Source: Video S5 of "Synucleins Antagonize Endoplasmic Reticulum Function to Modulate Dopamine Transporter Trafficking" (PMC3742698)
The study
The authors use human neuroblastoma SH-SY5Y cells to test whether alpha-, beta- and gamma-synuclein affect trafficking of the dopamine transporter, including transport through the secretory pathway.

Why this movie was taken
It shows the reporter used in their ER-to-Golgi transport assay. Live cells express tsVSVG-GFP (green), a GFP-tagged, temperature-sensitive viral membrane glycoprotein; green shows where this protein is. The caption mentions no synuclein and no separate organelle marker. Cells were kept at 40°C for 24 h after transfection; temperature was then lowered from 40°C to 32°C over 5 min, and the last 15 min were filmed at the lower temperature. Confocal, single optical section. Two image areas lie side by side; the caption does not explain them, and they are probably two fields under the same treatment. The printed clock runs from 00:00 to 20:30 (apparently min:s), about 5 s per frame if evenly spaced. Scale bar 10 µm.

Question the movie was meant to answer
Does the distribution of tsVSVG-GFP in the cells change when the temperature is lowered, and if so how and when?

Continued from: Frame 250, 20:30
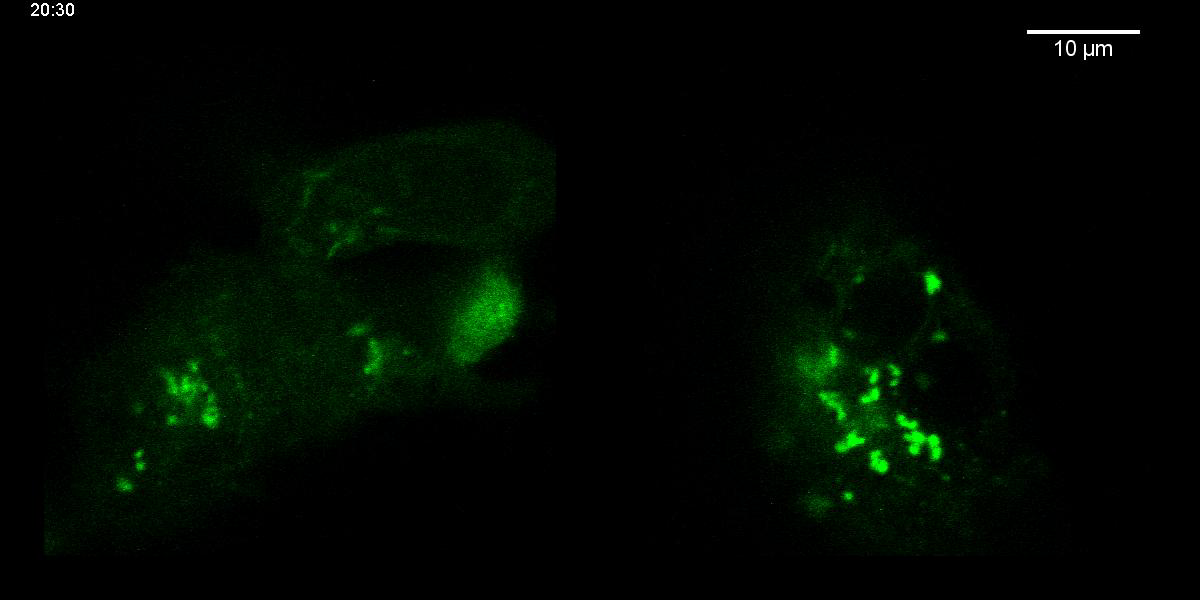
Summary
Cells make tsVSVG-GFP on ER-bound ribosomes. From other work, it misfolds near 40°C and is retained in the ER; at 32°C it refolds, trimerises and leaves in COPII carriers for the Golgi and then the surface. In HeLa cells it fills a web-like ER at 39.5°C and overlaps a cis-Golgi marker 20 min after the shift to 32°C [PMC7538953]. Early on, these cells hold it in a cytoplasmic mesh and nuclear envelopes (00:00–3:12), while focal shifts cause much of the apparent change. The large group hints at export from about 3:30, during the ramp if the clock starts with cooling. Its spots coarsen from about 6:20 and by 8:04, roughly three minutes after the ramp should have ended, they are bright bodies about a micrometre across in a thinner ER haze. The lower cells of the other field form clear clusters from about 9:00 to 10:42. The upper cell (the dim neighbour that replaced the first upper cell) shows bodies from about 12:16, when the slice returns to that part of it. The bodies then remodel into rods, arches and stout clusters and hold a growing share of the signal until about 18:36. They are probably Golgi elements or ER-Golgi intermediates. Faint envelopes persist, and no clear plasma-membrane rim appears.

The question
Yes, the distribution changes: tsVSVG-GFP goes from a reticular ER pattern with labelled nuclear envelopes to compact, mostly juxtanuclear bodies. In the large group, the share of signal in bright structures is about 1% at 3:17, 3% at 6:25, 7% at 8:04 and 19% at 20:30. The round compartment's rim loses about half its brightness between 4:12 and the end at nearly constant size. Bleaching and defocus may add to that loss, but cannot explain bodies that brighten. The movie answers *whether and how* fairly clearly, but *when* only partly. Drifting focus, which differs between the fields, blurs the onset. I place it between about 3:30 and 8:04 in the large group, most likely after about 5:30, and between about 7:00 and 9:00 in the lower cells of the other field. Without a marker, Golgi identity is inferred. Without a 40°C control, the movie alone does not prove that cooling caused the change. Surface delivery is not shown; the VSVG-GFP cells of Video S4 do show a clear surface outline beside a juxtanuclear cluster, so a comparable rim should have been recognisable.

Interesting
1. The cargo bodies never gather into one compact Golgi by 20:30, although some join into bars that last for minutes. The Golgi may be fragmented by heat or cargo load, or a ribbon may be cut by the thin slice. Confidence in separate profiles is high, in true fragmentation low. Test with z-stacks and GM130 or giantin labelling, with and without 40°C.

2. The large group concentrates cargo before the lower cells of the other field, which could reflect expression level, cell state or local cooling. The upper cell may not be late at all: it had no bodies when cut through its nucleus up to about 4:41, but from 6:40 to about 12:00 the slice missed the part where they later appear. Confidence is moderate for the first difference, low for any delay in the upper cell. Test by tracking many cells volumetrically against expression, with Golgi and ER markers.

3. Reporter-bearing strands and spots lie inside several dark, rimmed compartments. They may be nuclear envelope infoldings, but some compartments could be vacuoles or swollen ER. ER-Tracker-stained cells in Video S2, whose caption mentions no heat step, also have more than one large dark compartment with short inner strands, so neither feature need come from 40°C. Confidence is moderate. Test with a DNA dye, lamin and ER markers, and electron microscopy, comparing 37°C and 40°C.

